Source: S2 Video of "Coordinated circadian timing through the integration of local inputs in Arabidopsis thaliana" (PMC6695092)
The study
The authors image a circadian clock reporter across whole, intact Arabidopsis thaliana seedlings, under several light conditions, treatments and genetic backgrounds, to ask how clock timing compares within and between organs (cotyledon, hypocotyl, root, root tip).

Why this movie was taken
It is the light-dark (LD-to-LD) case, a single representative seedling. Wild-type (Col-0) seedlings carrying GI::LUC (promoter of the clock gene GIGANTEA driving luciferase) were grown for 4 days in 12 h light-12 h dark, sprayed with luciferin, then imaged still under light-dark cycles (red plus blue LEDs by day, off at night) at 22 °C on vertical plates. Single panel. Colour shows luminescence, reporting GI promoter activity: dark purple is low, yellow is high; the colour bar is marked 400 to 1000 (units not printed). One frame every 90 min (20 min exposure), covering 120 to 240 h under light-dark cycles; no clock is printed. Scale bar 0.5 mm.

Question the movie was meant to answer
How does GI::LUC luminescence change over time in the different parts of a seedling kept in light-dark cycles, and how does its timing compare between and within organs?

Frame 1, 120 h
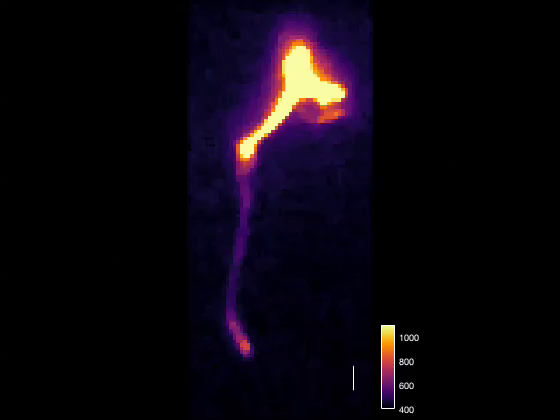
The seedling carries a circadian clock in nearly every cell, a feedback loop of transcription factors that is reset daily by light. GI belongs to its evening arm: in other work, CCA1 and LHY repress it around dawn, its expression peaks late in the day, and the evening complex helps shut it down at night. Luciferase loses activity as it turns over luciferin, so luminescence follows recent GI promoter activity with some lag. The cotyledons and hypocotyl perceive light directly and export sugar. The root depends on that sugar and grows from a meristem at its tip. The experiment asks whether a shared light-dark cycle holds these organs to one phase or leaves offsets between and within them.

At present GI::LUC output is strongest in the shoot. The cotyledons and hypocotyl exceed the display range, so their rhythm cannot be judged here. Signal falls abruptly near the hypocotyl-root junction, stays low along the mature root and rises again at the root tip. The tip's small, densely packed, metabolically active cells probably contribute, as could an earlier phase of GI expression or better luciferin supply. One frame gives level, not phase; fresh luciferin may also inflate this first reading.

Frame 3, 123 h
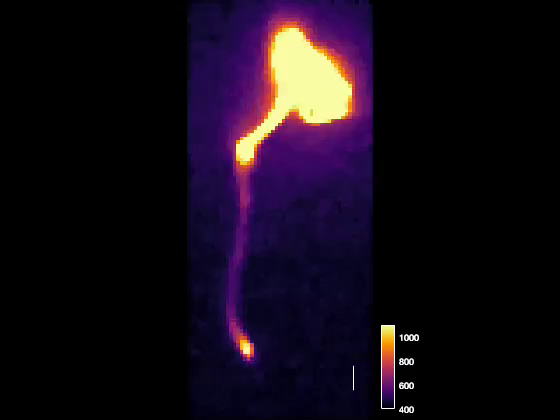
GI promoter output is climbing in both the shoot and the root tip, mostly in the second half of this interval. The shaded-looking lower part of a cotyledon brightens modestly at first, then passes the display limit. Root-tip signal dips slightly, then reaches the limit in a small patch. A faint glow also appears across the whole field, even over bare agar, between 120 and 122 h, as expected if lights came on and 120 h is dawn. This is then probably the morning rise of GI, with light induction adding to the release from CCA1/LHY repression. The shoot's jump within one sampling interval, so soon after dawn, suits an acute light response best. Better luciferin access or ATP supply could also lift luminescence, and delayed chlorophyll fluorescence could add to it in green tissue, though hardly in the root tip.

The uppermost root brightens a little. The mature root below gains only about 40 units, nearly half of it the field-wide glow, so it may lag or simply have low amplitude. The cotyledons' apparent expansion is mostly bright signal and glow, not growth. The rise gives no support to my earlier suggestion that fresh luciferin inflated the first reading. Peak order is still unknown.

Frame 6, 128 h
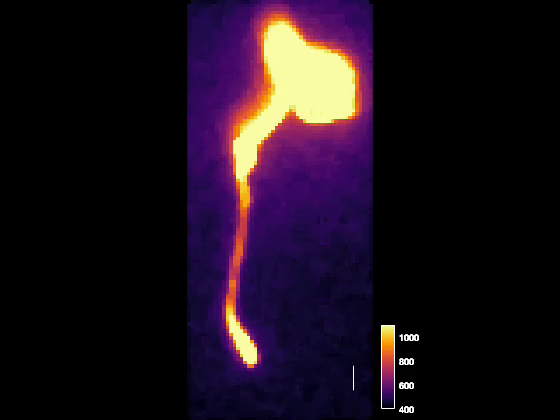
GI promoter output now rises along the whole root, so the mature root is not flat as it seemed at 123 h. It brightens slightly by 124 h, then clearly by 126 and 128 h. The shoot does not climb steadily: at 124 h one cotyledon's bright outline shrinks and its lower part drops back into range, before both grow again by 126 h. A fast rise, a brief dip and then a longer climb suggest an acute response to lights-on followed by the clock-driven rise. The later climb fits GI's afternoon activation after CCA1/LHY repression fades, if 120 h is dawn. The root's rise also argues against chlorophyll delayed fluorescence as the main source there.

High signal extends shootward from the tip and rootward from the hypocotyl junction, leaving the middle root dimmest. The tip reached high output before the mature root, which could mean an earlier phase there, but a stronger rhythm would also cross a given level sooner. The two-ended spread may reflect phase differences, perhaps with local coupling between cells, or one shared rise with different amplitudes. Glow from the shoot probably adds to the uppermost root.

The shoot remains off scale, though its stronger surrounding glow by 128 h suggests output is rising again. The root tip advances slightly, consistent with growth. No organ has clearly peaked.

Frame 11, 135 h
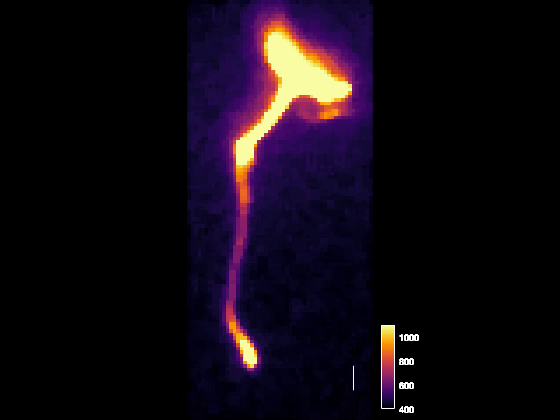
GI promoter output passes its peak and falls throughout the seedling, completing the first daily wave. The mature root keeps rising after 128 h, is brightest around 130-132 h, then drops steeply to near 600-700 by 135 h. If 120 h is dawn, this peak sits near dusk. The fall probably combines loss of light induction with repression by the evening complex, followed by luciferase decay, which delays the visible decline.

The shoot's glow is strongest around 129 h, and the lower cotyledon falls back into range at 132 h, while the mature root is still near maximum. This hints that the cotyledon leads the mature root by an hour or two, close to the sampling interval. The hypocotyl and main cotyledon region stay off scale, so their peaks remain hidden.

High output retreats toward the root tip, which remains brightest. A stronger rhythm there could explain both its early rise and late persistence, so threshold crossings alone do not establish an earlier phase.

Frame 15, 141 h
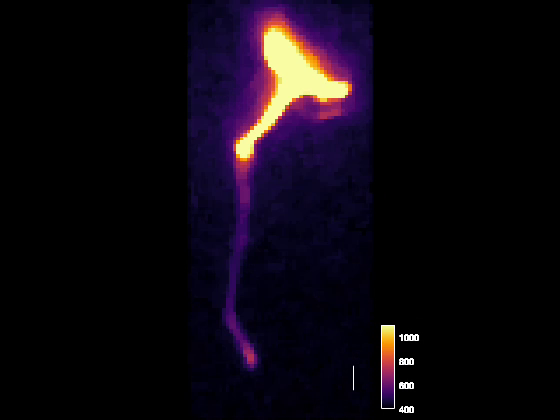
The seedling moves into its night trough, though the shoot pauses on the way. The mature root levels off near 500-550, so most of its fall had already occurred. The root tip drops later and steeply: its off-scale zone shrinks to a small spot just behind the apex by 138 h, and by 141 h it reads only about 750. The tip hardly advances, so this shrinkage is loss of output, not tissue growing past. Evening-complex repression is probably keeping the promoter low while remaining luciferase decays.

A stronger tip rhythm could produce this tipward retreat even without a later phase, because brighter cells take longer to fall to a given level. A genuine delay toward the tip is also possible.

The lower cotyledon holds steady from 135 to 138 h, then falls from about 800-900 to 700-750. Over the same hours the bright outlines of both main cotyledons widen again, until about 138-140 h, before shrinking by 141 h. This may be a small night-time rebound in the cotyledons' GI output, since the root shows none, but a change in how the cotyledons face the camera could do the same. The hypocotyl and main cotyledons stay off scale, which suggests high expression rather than arrhythmia.

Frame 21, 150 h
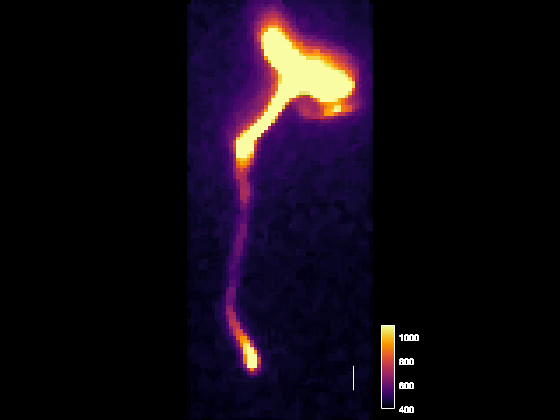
The seedling passes through its trough and begins a second GI wave, about 24 h after the first, as expected if the light-dark cycle holds the clock. The lower cotyledon and shoot glow are dimmest around 144 h. By 146 h the faint field-wide glow returns, marking lights-on and so dawn at about 144 h. The shoot steps up at the same time, changes little until 148 h, then climbs sharply. The first step may be acute light induction, or delayed chlorophyll fluorescence in green tissue. In a published clock model, CCA1/LHY protein present at dawn limits such acute light activation of GI in shoots [PMC5006879]. The later climb better fits GI activation as that repression fades.

The root tip reaches its minimum later, at 144-146 h, when it barely exceeds the mature root. It then brightens by 147 h and exceeds the display limit by 150 h, with high output reaching shootward, while the middle root rises only slightly; about half or more of the middle root's first step at 146 h is the field-wide glow. Because tip and mature root start from similar levels, a higher baseline cannot explain the tip's early rise. This leaves an earlier phase there or a larger amplitude. The uppermost root also brightens, repeating the two-ended pattern.

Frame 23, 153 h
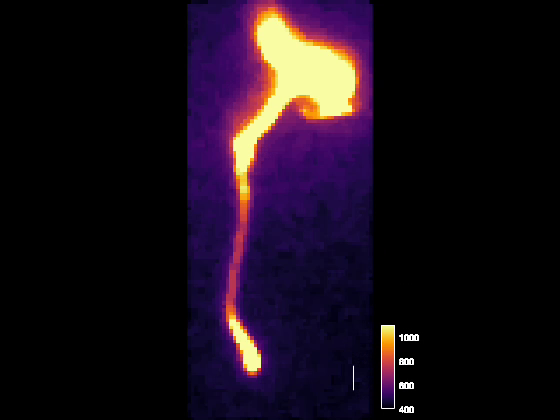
The clock is in the steep late-day rise of its second GI wave, with promoter output climbing in every part still on scale. If dawn was 144 h, this fits continued GI activation as CCA1/LHY repression fades, with light adding to it. The middle root now joins in, rising from about 550-600 to 700, well after the tip.

High output reaches roughly 0.5 mm farther shootward from the tip, mostly by 152 h, while the apex barely advances. Cells already in place must therefore be raising their output. The uppermost root climbs from about 700 to near 1000, far more than the glow beside it, so spill from the shoot explains only part of that rise.

The two-ended pattern thus recurs in a second cycle. The uppermost and middle root steepen together, however, so along that stretch a difference in amplitude is enough to explain the brighter upper end. At the tip an earlier phase is still possible, but a gradient in amplitude would also move this boundary. The lower cotyledon keeps rising, and no organ has visibly peaked.

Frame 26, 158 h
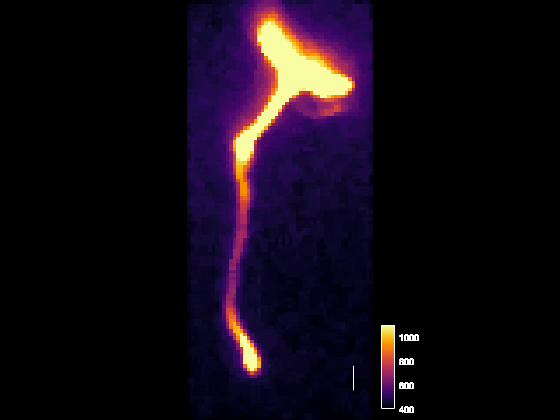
The seedling passes its second GI peak and starts down, with the cotyledon turning before the root. The exposed lower cotyledon crests near 153 h and is already slightly dimmer by 154 h, while the mature root still climbs, reaching about 750-800 at 154-156 h before falling to 650-700 by 158 h.

Both organs crest about 24 h after their first peaks, and a cotyledon lead of roughly 1.5-2 h recurs. This supports a phase offset under a shared light-dark cycle. If dusk is 156 h, the cotyledon's early decline cannot come from lights-off, and probably reflects its clock's own repression of GI. The faster, seedling-wide drop after 156 h fits lost light induction added to that repression.

The other cotyledon's bright outline is widest near 154 h, with the mature root, so the two cotyledons may not turn together. The tip's off-scale zone is also longest near 154 h and little changed at 156 h, then retreats toward the apex. Its peak is hidden, so its lead over the mature root still rests on its earlier rise.

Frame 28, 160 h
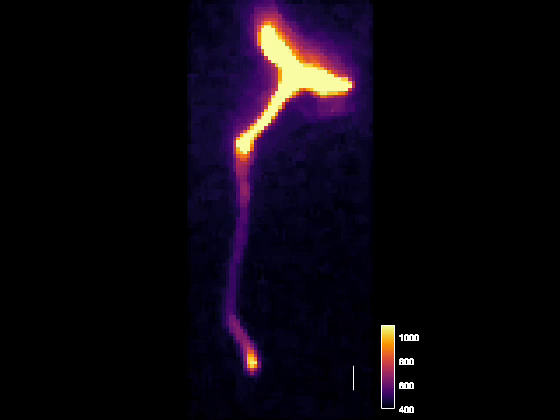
The GI promoter has largely shut down across the seedling, and the second wave is falling toward its night trough. The mature root drops most by 159 h, then more gently to about 500-550. A decelerating fall like this is what decaying luciferase would give once evening-complex repression and darkness, if dusk was 156 h, have nearly stopped new synthesis.

The root tip falls steeply too. Its off-scale zone shrinks to a short patch at 159 h, and by 160 h only a spot near 1000 remains just behind the apex. The apex barely moves, so these cells are losing output. In the first cycle such a spot was still off scale at 138 h, so this wave reaches that level slightly sooner. That could reflect a lower peak, perhaps from luciferin depletion, as readily as an earlier phase.

The uppermost root and lower cotyledon dim to about 600-700. The hypocotyl's off-scale outline narrows, suggesting that it is falling as well, although its core remains unreadable.

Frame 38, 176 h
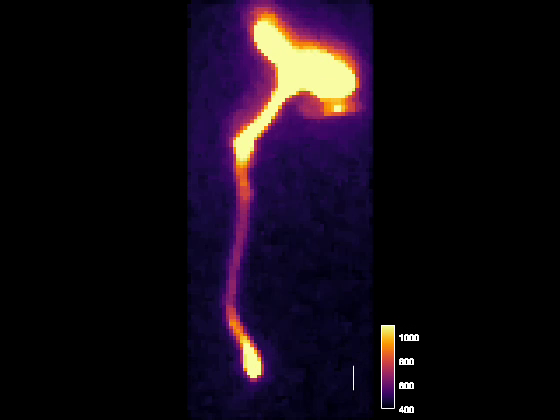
The seedling passes its night trough and begins a third GI wave, again 24 h on, as an entrained clock should. All readable parts are dimmest at 168 h, the presumed dawn. The lower hypocotyl and one cotyledon's end finally drop to about 900, so the hypocotyl is rhythmic, not merely high. This lower floor may reflect luciferin depletion or a deeper trough.

By 171 h output steps up in both shoot and root, then the shoot barely changes to 172 h before surging by 176 h. This repeats the earlier two-stage rise, probably acute light induction followed by release from CCA1/LHY repression. Delayed fluorescence could add to the shoot's step, but hardly the root's, although part of the root's step is the field-wide glow that returns at lights-on.

The root tip does not pause: it climbs from about 600 to 800, then 1000 by 172 h, and is off scale by 174 h, while the middle root reaches only 650-700. Its continued climb during the shoot's pause could mean an earlier clock-driven rise at the tip, although amplitude still contributes. The uppermost and middle root step, pause and climb together. The uppermost root gains more, so the two-ended pattern returns here as a difference in size rather than a clear lead.

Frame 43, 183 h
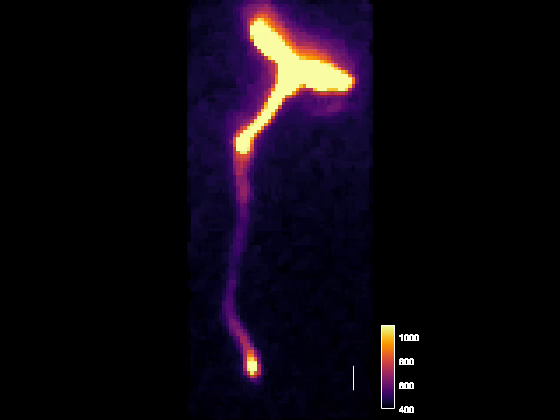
The seedling crests in its third GI wave and falls steeply, about 24 h after the second. The exposed lower cotyledon peaks near 177 h and is already dimmer by 178 h, when the uppermost and middle root reach their maxima. Its lead over the mature root thus recurs for a third day, though here it is only about one sampling interval.

Both decline slightly by 180 h, the presumed dusk, so clock repression of GI probably starts the fall. The sharp drop by 182-183 h, leaving the middle root near 500-550, fits lights-off and evening-complex repression, with remaining luciferase decaying.

Just shootward of the root tip, high output extends farthest at 178 h, then retreats, leaving a small off-scale spot by 183 h. That zone turns with the mature root, so its early rise may partly reflect larger amplitude; the tip core's peak is hidden. The apex does not advance, so growth cannot explain the retreat.

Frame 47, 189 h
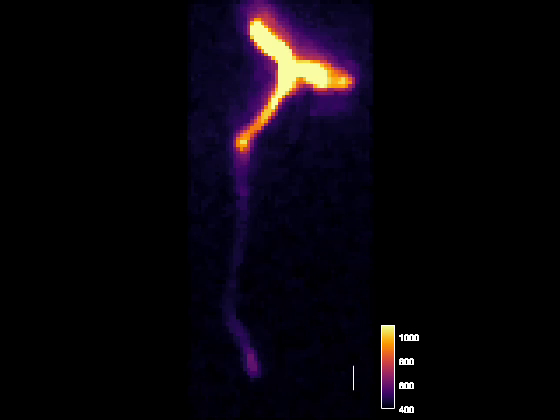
The seedling is deep in its third night, and its GI promoter is probably close to silent under evening-complex repression, so the dimming now largely tracks loss of luciferase made earlier. The mature root, already low, sinks only slightly, to about 450-500. The root tip falls furthest on scale, from off scale at 183 h to roughly 850-900 at 184 h and 600 at 189 h, nearing the mature root again. Its apex does not advance. This late fall may reflect a higher starting level rather than a later phase.

The shoot empties more slowly from its higher level. The lower hypocotyl drops to about 900, while a spot near the root junction stays brighter, and one cotyledon's end comes back on scale at 188 h. These regions reached similar levels only around presumed dawn at 168 h, but now do so about 3 h before the next one. A falling ceiling from luciferin depletion could explain this as readily as an earlier or deeper trough. The upper hypocotyl and inner cotyledons remain unreadable.

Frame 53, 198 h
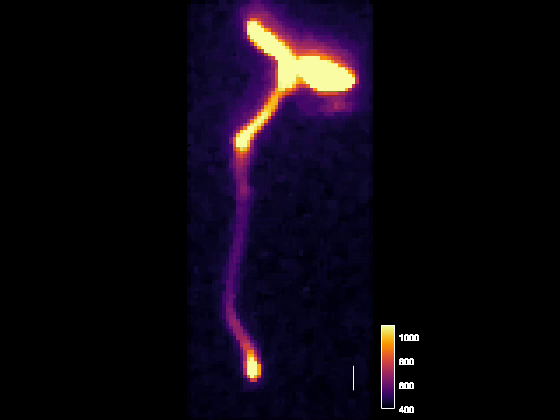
The seedling passes its night trough and starts a fourth GI wave. Its readable parts are dimmest near 192 h, the presumed dawn, 24 h after the last minimum, so the low levels at 189 h did not signal an earlier trough. The lower hypocotyl falls to about 800, below its previous floor, which still fits luciferin depletion or deeper repression.

The hypocotyl splits internally after dawn. Its upper and middle parts brighten by 194-195 h, then dim through 198 h, most clearly near the cotyledons, while its base keeps rising off scale. A transient upper response suggests acute light induction, perhaps with delayed fluorescence. The base's sustained rise probably adds clock-driven activation. The exposed cotyledon climbs throughout and surges by 198 h, whereas the other cotyledon's bright outline grows at 195 h and shrinks at 196 h, like the upper hypocotyl. The transient response is therefore probably shared by more of the shoot.

The root tip barely changes by 194 h, then passes about 750 and 900 before going off scale at 198 h, while the middle root reaches only 550-600. Both began near 450-550, so the tip again rises earlier or more steeply. The uppermost root is brighter than the middle, but both gain about 115 units in the same steps, so no lead can be read between them.

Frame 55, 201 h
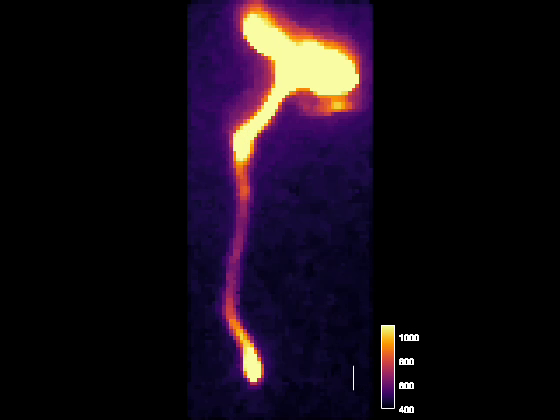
The seedling is in the steep late-day rise of its fourth GI wave, about 24 h after the third, with promoter output climbing in every readable part and none yet turning down. If dawn was 192 h, this again fits clock-driven GI activation following release from CCA1/LHY repression, with light adding to it.

The upper and middle hypocotyl, which had been dimming, reverse and go off scale by 200 h. Their earlier brightening was therefore a separate, transient response, probably to light, and their main rise comes later than the base's. Cells within this organ may differ in phase, or simply in how much acute response they add.

The lower cotyledon climbs from about 700 to near 1000, with the larger step by 200 h. In the root, high output spreads shootward from a tip that barely advances, so cells already in place are raising expression. The uppermost root reaches about 850 and the middle only 600-650. The middle's smaller rise is already slowing by 201 h while the uppermost root's continues, so its dimness reflects lower amplitude, not a lag.

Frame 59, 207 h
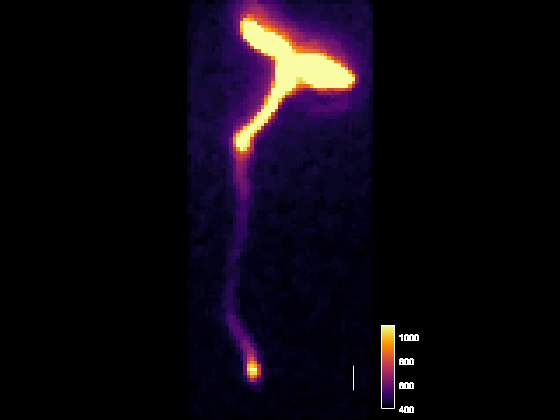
The seedling crests in its fourth GI wave and shuts the promoter down, again about 24 h after the last. The exposed lower cotyledon is already dimmer at 202 h, so it peaked near 201 h. The uppermost root still brightens to its maximum at 202 h, but the middle root is level between 201 and 202 h. The cotyledon's lead is therefore just resolved against the uppermost root and no longer resolved against the middle root.

All have declined by 204 h, the presumed dusk, so clock repression of GI probably starts the fall before lights-off. The steeper drop to 207 h, leaving the middle root near 500, fits darkness and evening-complex repression while luciferase decays.

The hypocotyl base holds its off-scale extent to about 204 h, then shrinks; its true peak is hidden. Just behind the root tip, high output reaches farthest at 202 h, close to the mature root's crest. By 207 h only a spot near the limit remains. Thus the tip region rises early without clearly peaking early, so larger amplitude may explain part of its apparent lead.

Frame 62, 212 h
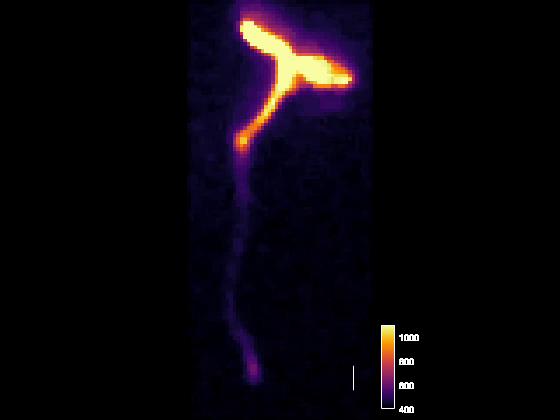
The seedling is well into its fourth night, with the GI promoter probably held near silence by the evening complex while luciferase made earlier is lost. The root tip falls from near the limit to about 850 by 208 h, 700 by 210 h and 600-650 by 212 h. This slowing decline fits reporter decay with little new synthesis. The middle root is almost at its floor, near 450, and the apex does not advance.

The hypocotyl dims unevenly. Its lower part comes on scale by 208 h and reaches about 850-900, while a spot at the root junction stays slightly brighter and the upper part is still off scale. This could reflect level or cell density as readily as phase.

The lower hypocotyl and one cotyledon's end reach these levels about one sampling interval earlier in the cycle than last night, whereas the tip keeps nearly the same schedule. The whole clock therefore has probably not shifted; falling shoot output, perhaps from uneven luciferin depletion, is likelier.

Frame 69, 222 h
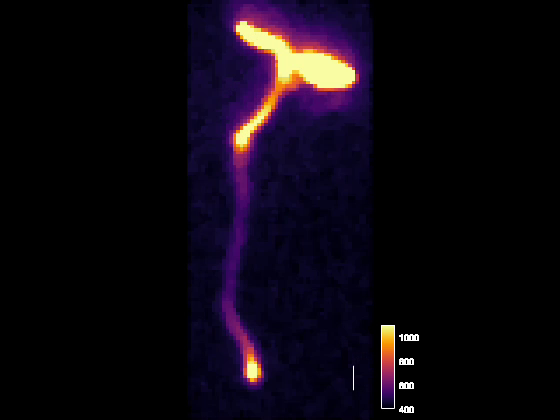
The seedling passes its fourth night trough and begins a fifth GI wave, with readable parts dimmest at 216 h, the presumed dawn, 24 h after the last minimum. The lower hypocotyl bottoms near 750-800, slightly below its previous floor, still consistent with luciferin depletion or deeper repression.

After dawn the hypocotyl splits again. Its middle jumps to the display limit by 219 h and dims by 220 h, while its base climbs steadily off scale; the part just below the cotyledons is still fading at 222 h. This probably overlays a transient light response on an earlier clock-driven rise at the base. The readable cotyledon blade hardly brightens at 219 h, then surges off scale by 222 h. The other cotyledon's bright outline, however, grows at 219 h and shrinks at 220 h, in step with the hypocotyl. The transient is thus uneven across green tissue. Delayed fluorescence should favour both blades, so it is a poor sole explanation, but it cannot be excluded.

The root tip climbs without pause from about 500 to 700, 800 and then off scale, while the middle root reaches only 550. Similar starting levels again favour an earlier or steeper rise at the tip.

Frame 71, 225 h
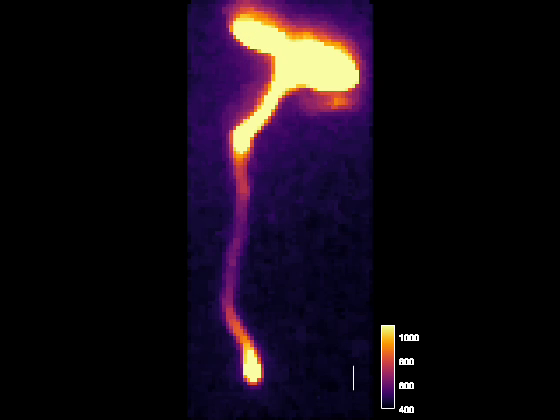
The seedling is in the steep, late-day rise of its fifth GI wave, 24 h after the fourth. Every readable part climbs and none has turned, which fits GI activation after CCA1/LHY repression fades, with light adding to it.

The upper and middle hypocotyl, dim at 222 h, are off scale by 224 h, about 8 h after presumed dawn, as on the previous day. The base was already high, so the split between a transient light response and a later main rise recurs within this organ.

The lower cotyledon climbs from about 600 to 850, and the uppermost root to about 750, while the middle root reaches only about 600. High output spreads shootward from a nearly stationary tip, so cells already in place are raising expression, and the two-ended pattern returns.

The lower cotyledon and uppermost root were brighter at the same point yesterday. Unchanged timing with lower levels suggests luciferin depletion, or weaker local expression, rather than a clock shift.

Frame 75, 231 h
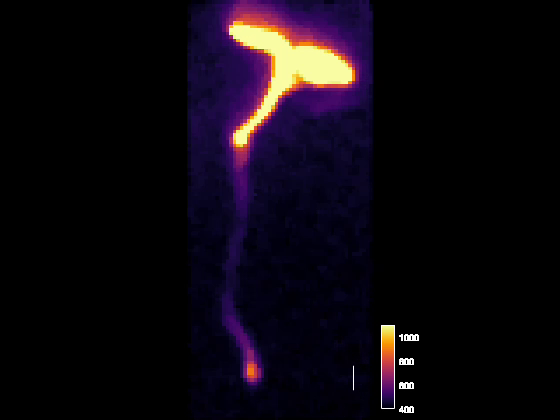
The seedling crests in its fifth GI wave and shuts the promoter down, 24 h after the fourth. The lower cotyledon was at or near its peak at 225 h: it dims slightly by 226 h and clearly, to about 700, by 228 h. The middle root dims slightly by 226 h too, while the uppermost root holds. The cotyledon therefore no longer leads the mature root measurably; the offset that was 1-2 h in the second and third cycles has closed to less than one sampling interval. The cotyledon's early turn precedes the presumed dusk at 228 h, so clock repression of GI probably starts it.

The hypocotyl base keeps its off-scale extent until 228 h, then shrinks. After that, darkness, evening-complex repression and luciferase decay probably drive the steep fall everywhere, with the middle root near 450-500.

The root tip's high zone contracts to a spot by 230 h and about 850 by 231 h, whereas at 207 h it was still near the limit. The tip now also reaches low levels slightly sooner, so falling reporter output, perhaps from luciferin depletion, is probably no longer confined to the shoot.

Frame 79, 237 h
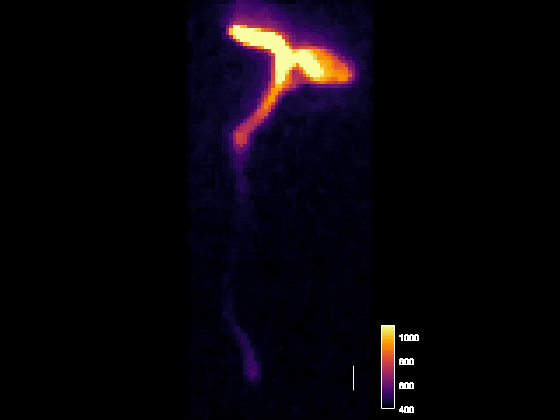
The seedling nears the end of its fifth night, with the GI promoter probably still repressed while luciferase made earlier is lost. The root tip falls from about 850 to 700 by 232 h and 550 by 237 h, slowing as decay without much new synthesis would, and the middle root fades almost into background.

The hypocotyl comes into range from its base upward. The base is on scale by 232 h and reaches about 750 by 237 h, while the part just below the cotyledons stays off scale. Above background, though, the base, lower and middle hypocotyl each lose about 40% between 232 and 237 h. Parallel decay from different starting levels is enough to make the base drop below the limit first, so this order is not evidence that the base's clock runs ahead. The base's earlier rise on previous mornings still needs explaining. Likewise, the root tip rises first but falls last relative to the middle root, as larger amplitude can explain.

One cotyledon dims from its far end inward from 234 h, earlier in the cycle than last night. Continued luciferin depletion explains this more simply than a clock shift.

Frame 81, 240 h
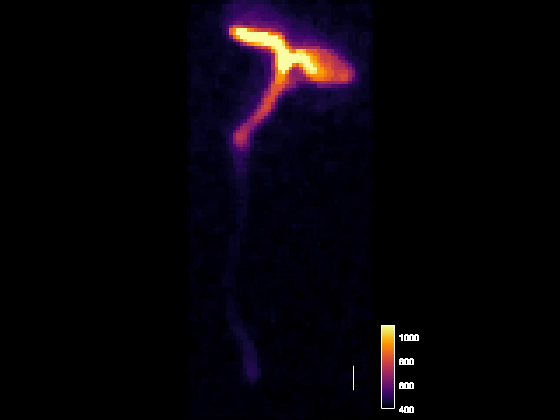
The seedling ends its fifth night still dimming, so its GI promoter has probably stayed repressed up to the presumed dawn at 240 h. With no later frame, this can't be confirmed as the minimum, but earlier troughs mostly fell at the same point, as a 24 h entrained rhythm predicts. No organ visibly rises ahead of dawn.

The hypocotyl is still fading along its whole length. The base sinks from about 750 to 700, the middle from about 800 to 750, and the off-scale zone above retreats toward the cotyledons. Each part loses roughly 10-20% of its signal above background, so the hypocotyl shares one slow decay, and the base's lower level does not show that it reached its floor first. The readable cotyledon blade drops from about 900 to 800, and its off-scale inner part narrows.

The root tip sinks only slightly, to about 500, close to the faint mature root. Luciferase decay probably accounts for most of this dimming. Over five days, the shared cycle holds a common period, with small timing differences within and between organs; the tip's early rise still cannot be separated from larger amplitude.

